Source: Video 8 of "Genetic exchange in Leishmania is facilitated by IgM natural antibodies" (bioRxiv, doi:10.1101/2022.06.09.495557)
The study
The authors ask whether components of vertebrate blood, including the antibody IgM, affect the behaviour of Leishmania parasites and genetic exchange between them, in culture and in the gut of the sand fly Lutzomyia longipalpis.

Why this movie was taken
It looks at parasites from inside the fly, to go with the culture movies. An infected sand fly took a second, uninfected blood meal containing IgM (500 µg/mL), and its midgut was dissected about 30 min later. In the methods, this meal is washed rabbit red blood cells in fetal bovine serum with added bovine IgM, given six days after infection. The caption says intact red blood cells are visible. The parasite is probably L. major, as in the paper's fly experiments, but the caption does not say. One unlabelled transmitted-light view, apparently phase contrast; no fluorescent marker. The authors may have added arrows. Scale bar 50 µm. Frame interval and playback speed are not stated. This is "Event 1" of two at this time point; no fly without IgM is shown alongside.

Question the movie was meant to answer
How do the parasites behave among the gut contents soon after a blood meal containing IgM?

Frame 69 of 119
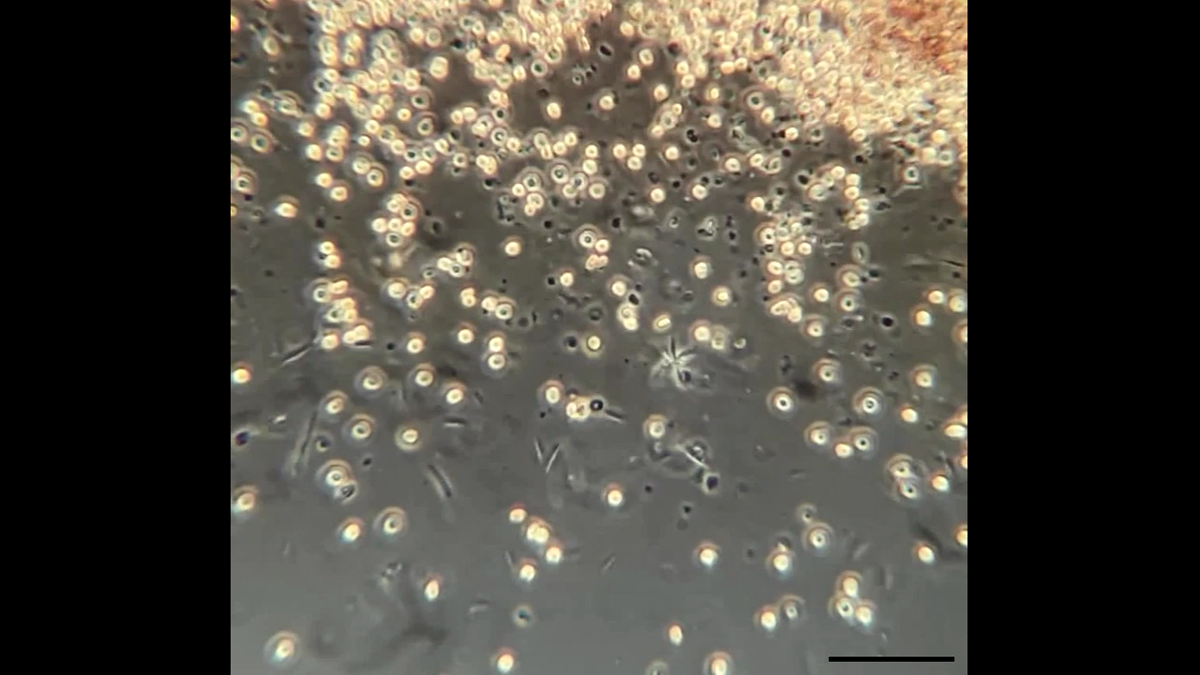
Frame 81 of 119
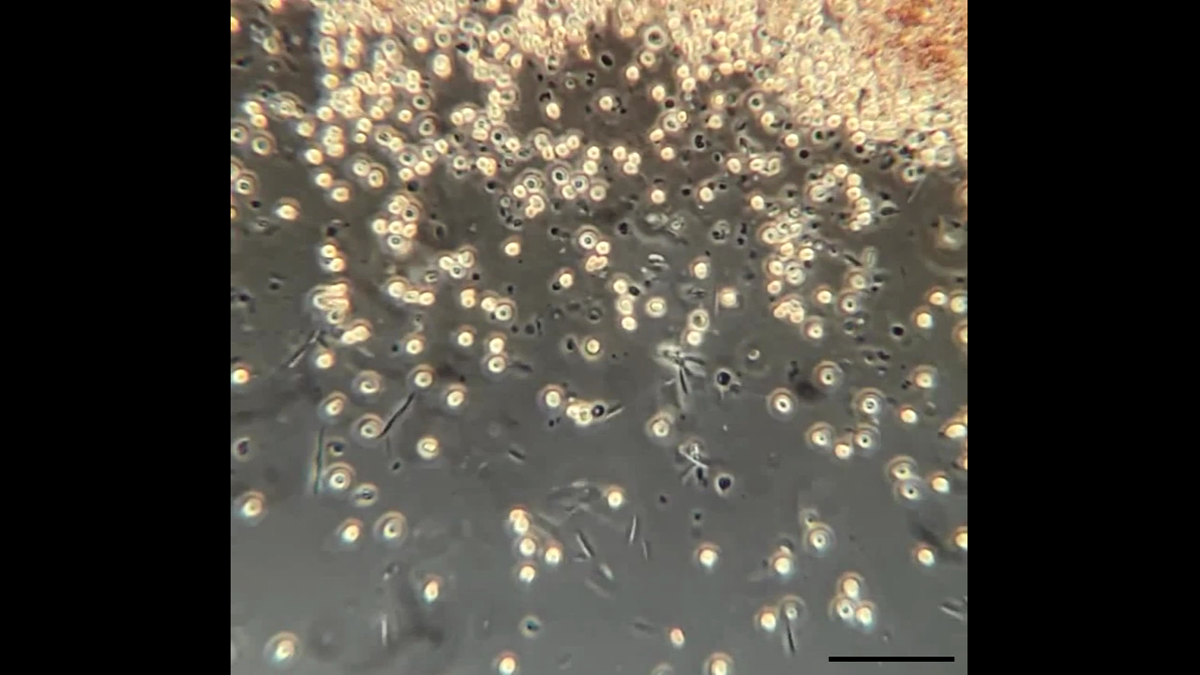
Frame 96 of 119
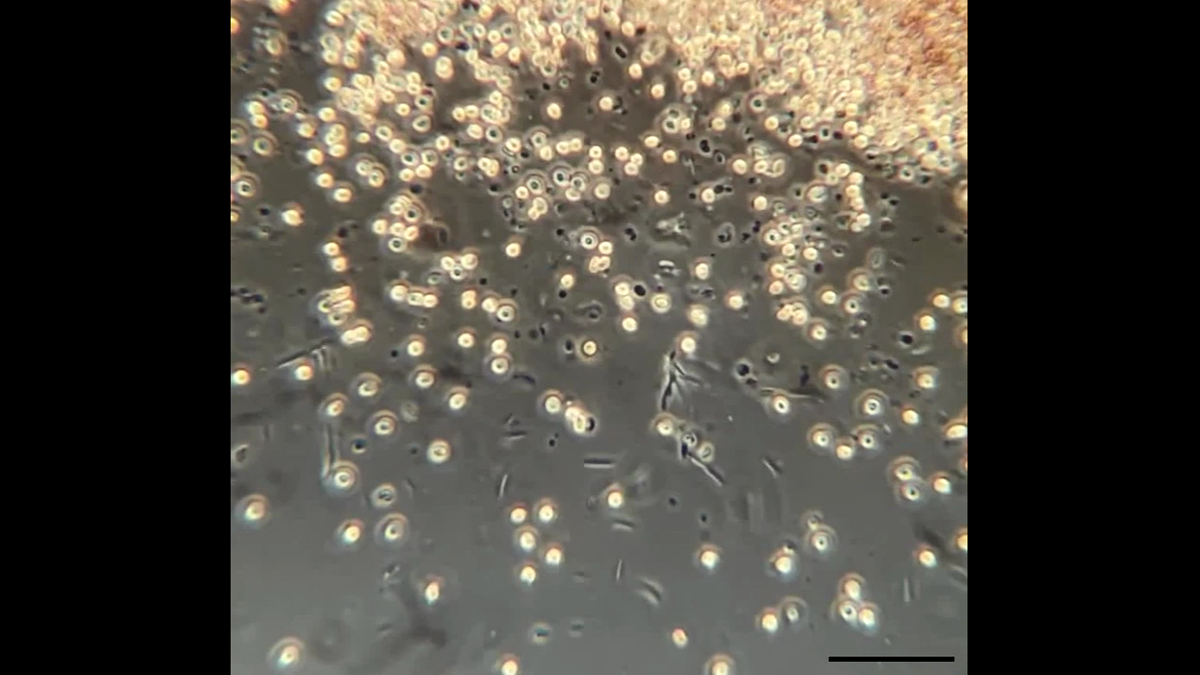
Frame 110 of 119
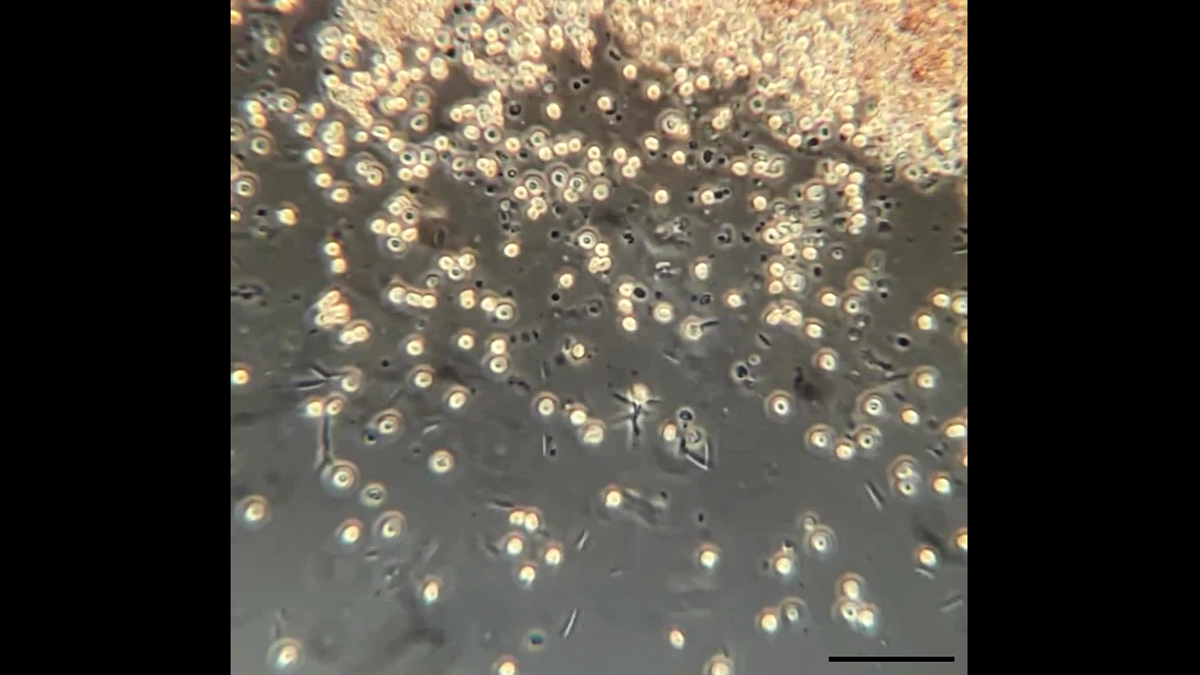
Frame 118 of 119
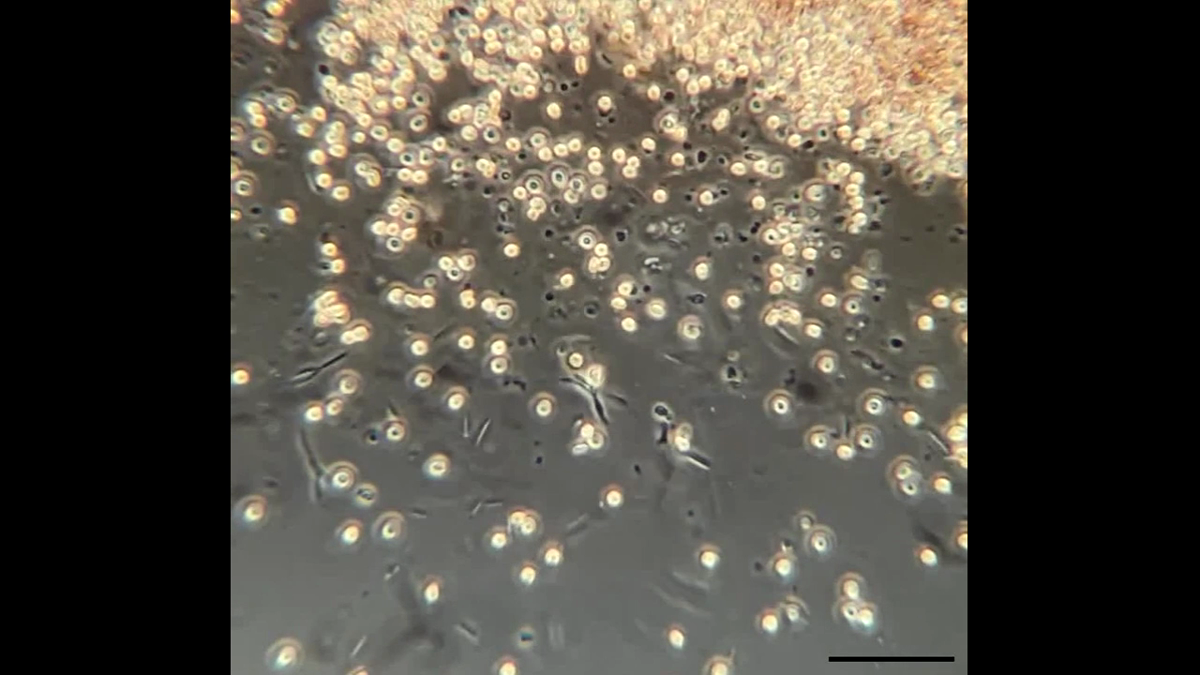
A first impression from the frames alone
The motile parasite cluster carries a red cell along. Frames: one red cell stays at the edge or core of the star in every sampled view from about 94 to 118. It shifts by several red-cell diameters while most nearby red cells barely move. The star turns and loses visible arms, but the red cell does not lag behind. Knowledge: promastigotes pull with the flagellum, and IgM is multivalent. Inference: the red cell is physically held, either by flagellar snagging or by antibody that also recognises red-cell glycans (bovine IgM on rabbit red cells is a cross-species pairing). A mixed parasite and red-cell cluster would mean that agglutination in the gut is not purely parasite to parasite. It could also change drag on the cluster and keep it near the blood.

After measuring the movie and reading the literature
Parasite star and one red cell travel together
In one event, in gut contents from a sand fly fed blood with IgM, a small star of Leishmania parasites and one red blood cell moved together by about 20 µm while 12 of the 15 nearest tracked objects moved 2 µm or less; whether the cell was stuck by antibody, snagged, or just pushed by swimming parasites was not tested.

The cause of this event cannot be tested here: there is no IgM-free fly, no IgM label and no focal series. What can be seen is one event. Of three parasite clusters viewed enlarged at 30 minutes, one, the central star, clearly travels with a red cell.

From frame 95 to 118 that red cell moves 96 px, or 26 µm, about four red-cell diameters. In frames 101-118 it has the largest net shift of 131 tracked objects, whose median is 2 px; 12 of the 15 nearest moved 7 px or less, but three moved 13-23 px. The star's junction, hand-marked in 15 frames, moves almost as far (74 against 72 px). Their steps correlate at 0.83, or 0.70 with mean motion removed (p = 0.0004, optimistic because the marks were not blind and the event was chosen for moving). Other objects' steps correlate with the cell's at 0.50 at most. Drift is a poor explanation.

Two details of the first reading need correcting. Before about frame 99 the star mainly turns beside the cell. The link is also loose: separation falls from 26 to 10 px and returns to 18 px. A dark arm points at the cell in frames 97-106, then the cell lies over the junction. This suggests a flexible hold, but contact, and which partner drives the motion, are inferred.

Several results speak against a special red-cell bond. Red cells beside the star earlier are left behind. In Video 9 one red cell rides over the cluster and leaves, and another stays beside a cluster that does not travel. Elsewhere in this movie one red cell moved 119 px, farther than this one, and another 63 px beside single swimmers, with no cluster alongside. Snagging or towing by flagellates (about 50%) or pushing and flow (about 20%) is enough. IgM bridging, plausible because bovine IgM was given with rabbit cells, is about 18%.

The paper shows this pair without discussing it: Supplementary Fig. 6a circles a still much like frame 104, labelled only as the start of clump formation. In the passages read, red cells are meal components. The nearest opened paper, PMC2903471, documents promastigotes adhering to red cells through complement in human blood. What remains new is one filmed case of a gut cluster and a red cell travelling together. It is a modest caution that early clumps may include red cells; IgM-free meals, or IgM absorbed on rabbit red cells, would test whether antibody matters.

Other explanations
(a) IgM cross-links parasite and red cell, about 18%. For: 500 µg/mL bovine IgM with rabbit red cells, sustained joint travel. Against: some touching red cells are left behind or leave (number not counted); separation is not fixed; untested for lack of controls.
(b) No attachment, the red cell is entrained by flagella-driven flow or pushed, about 20%. For: variable separation, three neighbours moved 13-23 px, and a red cell moved 119 px with no cluster. Against: an object ending 25 px away moved only 17 px and did not share its steps (r = -0.22).
(c) Other stickiness (debris, complement immune adherence, parasite lectin), about 9%. Immune adherence is documented in human blood; here red cells were washed into FBS, and non-primate red cells generally lack CR1 (established knowledge).
(d) Overlap at different heights, or whole-field drift, about 3%. Against: step correlation, and median object shift 2 px. Exact height is unproven.

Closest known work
PMC2903471 (passages opened): in human blood, promastigotes bind natural IgM and C3, then immune-adhere to erythrocytes. Same: Leishmania promastigotes joined to red cells in the presence of natural antibody. Different: human blood ex vivo, L. donovani and L. amazonensis, complement-dependent. Left as new: one filmed case of joint travel of a gut parasite cluster and a red cell, cause unknown.
Source preprint 10.1101/2022.06.09.495557 (passages opened): IgM clumps parasites; red cells not analysed in the passages read.
Not opened, title and opening only: PMC10734937 (trypanosomatid attachment to insect tissue); PMC8794473 and PMC10630298 (Leishmania hybridisation). The searches did not return the published version of the source.

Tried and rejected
Whole-field drift: rejected, median object shift 2 px. Duplicate frames inflating coupling: removed first. Rigid attachment: rejected, separation 10-26 px. All touching red cells are captured: rejected by cells left behind and by the Video 9 rider. Only clusters move red cells: rejected by movers of 63 and 119 px with no cluster alongside; another moved 57 px at frames 49-69 without obvious cluster contact. Not done: blind or automatic tracking of the star, and a systematic count of red-cell contacts and their outcomes. A check failed on a missing module.

